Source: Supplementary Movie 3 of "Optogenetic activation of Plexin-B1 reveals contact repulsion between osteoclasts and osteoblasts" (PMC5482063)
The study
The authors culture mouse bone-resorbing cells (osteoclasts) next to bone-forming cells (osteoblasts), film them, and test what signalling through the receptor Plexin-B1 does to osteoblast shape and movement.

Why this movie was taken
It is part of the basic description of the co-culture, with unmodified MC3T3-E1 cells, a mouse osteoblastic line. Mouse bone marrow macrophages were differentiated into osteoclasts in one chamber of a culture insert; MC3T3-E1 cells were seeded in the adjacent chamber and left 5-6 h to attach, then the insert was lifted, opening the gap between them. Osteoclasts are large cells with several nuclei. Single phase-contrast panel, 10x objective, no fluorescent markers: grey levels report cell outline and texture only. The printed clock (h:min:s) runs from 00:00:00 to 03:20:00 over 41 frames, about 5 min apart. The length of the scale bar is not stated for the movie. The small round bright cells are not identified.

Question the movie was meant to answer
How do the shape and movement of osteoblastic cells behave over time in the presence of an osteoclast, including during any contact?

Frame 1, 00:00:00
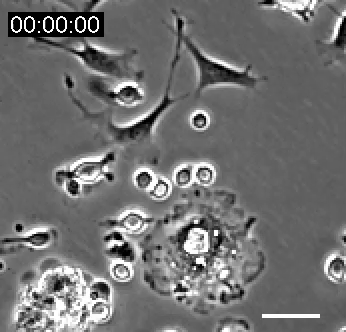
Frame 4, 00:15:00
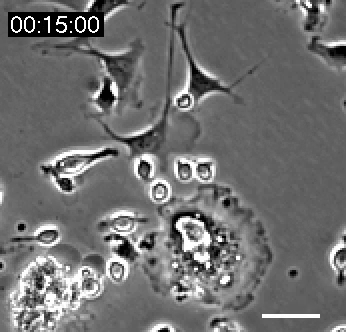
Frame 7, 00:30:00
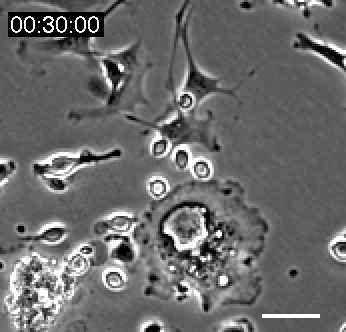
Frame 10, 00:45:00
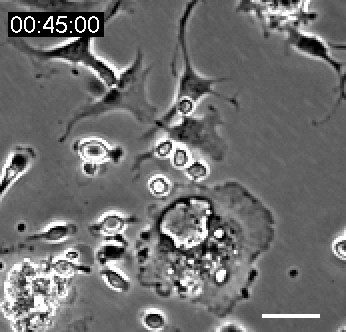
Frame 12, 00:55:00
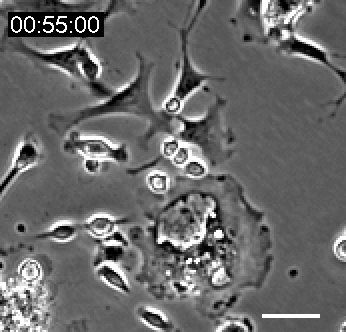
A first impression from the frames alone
A sharply bounded compartment takes over much of the osteoclast within about two hours. Seen: a small bright-rimmed body (00:00) enlarges almost continuously into a textured dome (01:35), then into an arc around a granular core (02:00-02:25). Its scalloped front reaches the cell edge. Enlargement is under way by 00:15, before any probable contact at 01:10-01:15, so contact did not start it. Known: osteoclasts are rich in vacuoles and undergo large membrane and actin rearrangements. Inference: it could be a giant fluid compartment built by macropinocytosis or vacuole fusion, a cytoplasmic thickening, or a change between spread and polarised states. Its textured grey interior, unlike the bright vesicles, argues against a simple clear vacuole. The background does not mention it.

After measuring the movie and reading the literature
Growing sharp-edged compartment inside one bone-resorbing cell
In one filmed bone-resorbing cell, a small bright-rimmed spot grew in about two hours into a sharp-edged compartment which, with a second smaller one that it met, covered about a third of the cell; growth was under way long before a bone-forming cell touched it, and what fills the compartment was not tested.

What could not be tested comes first: there is no membrane, fluid or actin label, no depth information and no osteoclast-only film, so content, fusion and cause are inferred. The account rests on one cell in one movie; growth from a spot was seen in none of four other informative movies.

At the start, this spread osteoclast carries a small bright-rimmed body beside its granular centre. Over two hours it becomes a broad, sharply bounded, streaked domain, dark outside and bright inside, that bends into an arc around the granular cytoplasm. Outlined by hand it grows from about 520 to 4,400 square pixels by 02:00 and 4,800 by 02:15, falls to 3,700 by 02:55 and recovers to 4,550. The footprint rises slightly while the share goes from 5% to 34%. The first reader's observation holds, corrected: a third of the footprint, and thin lamella stays outside the front along much of the margin.

Growth was already running before contact, about 28 square pixels per minute, against 33 after; the later figure includes a second compartment. Contact did not start it; a modest effect of contact is not excluded. A fixed debris spot holds position and darkness, against drift or gross refocus.

The second compartment is informative. A bright vesicle at lower right enlarges from about 00:50; the two meet near 02:00-02:05, and the wall between them thins to fine lines, hard to see by 02:30. Two births and a thinning septum suit fluid spaces better than an overlying cell or simple thinning. I favour a flattened giant vacuole or a sealed pocket beneath the cell. A thin central sheet inside a thick rim is the main rival: osteoclasts in S1 and S2 have a dark ring and pale centre, and the S2 centre seems to shrink. S5 and S6 show no such compartment.

The paper prints this cell at four times in Fig. 1d with the compartment enlarging, and Fig. 1b at 12 h shows about five similar-looking bodies. The passages and captions searched do not mention it; Supplementary Figs 2 and 4 were not viewed. It may be ordinary in this culture; the authors note these cells live 15-20 hours, so ageing or light stress may contribute.

The nearest opened paper shows ruffled borders in osteoclasts on coated non-bone surfaces; giant vacuoles form by coalescence in other cells. What remains new is a time course in one living osteoclast. Fluid-phase dextran with confocal sections, with and without osteoblasts, would decide between vacuole, ventral pocket and thin sheet.

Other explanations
(1) Cytoplasmic thinning, a thin central sheet inside a thick dark rim with no new membrane space, about 30%. For: S1 and S2 osteoclasts have a dark ring round a pale centre; podosome belts are known on artificial substrates. Against: vesicle-like origin, two separate nucleations and a septum. (2) Resorption-like pocket under the cell: ruffled borders form on vitronectin-coated non-bone surfaces. Included in the 60%; nothing here shows a ventral position. (3) Separate overlying or engulfed cell, about 7%: fan shape and bright trailing edge at 01:00-01:35 look cell-like; against, no visible nucleus, ninefold growth, an arc round the core, a second body. (4) Focus or stage artefact, about 3%: debris spot stable. (5) Contact with the osteoblast as the start: refuted in this cell, growth precedes it by over an hour; a soluble osteoblast signal is untested. Ageing or light stress is possible as a cause and untested; the authors give 15-20 h in-vitro life for these cells; this one still ruffles at 03:20.

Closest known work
Nearest opened: PMC2941467 (passages): osteoclasts on vitronectin-coated non-bone surfaces form podosome belts, ruffled borders and clear zones; same cell type, possible sealed ventral pocket; differs in relying on fixed-cell microscopy in the passages read, with no growing compartment followed. PMC11542918 (opened, passages): giant vacuole by coalescence in detached mammary epithelial cells with disrupted actin; same in coalescence; differs in cell, adhesion and trigger. PMC4675895 (opened, passages): macrophage giant cells with excess membrane; osteoclasts ingest 20 um beads; no spontaneous giant compartment in passages read. Abstract openings only: PMC10135754, PMC11171791, PMC9944300. What is left as new: a 5-min time course of one such compartment growing in one living osteoclast. That cultured osteoclasts can carry large vacuoles is general knowledge. Nine searches, title/abstract matching only.

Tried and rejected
Automatic footprint segmentation merged touching cells; replaced by hand outlines. Automatic pale-centre area in S2 leaked into background (over 11,000 px2); not used, so shrinkage there is by eye only. S1 granule count fell from 1451 to 716 px by frame 7, then rose again to 1563 as the region took in halos; only the early fall, matched by eye, is used, weakly. Interior grey levels not used to decide fluid or cytoplasm. S7 could not be opened (limit). A constant growth rate across contact was considered as proof that contact has no effect and dropped, because the later slope includes the second compartment.

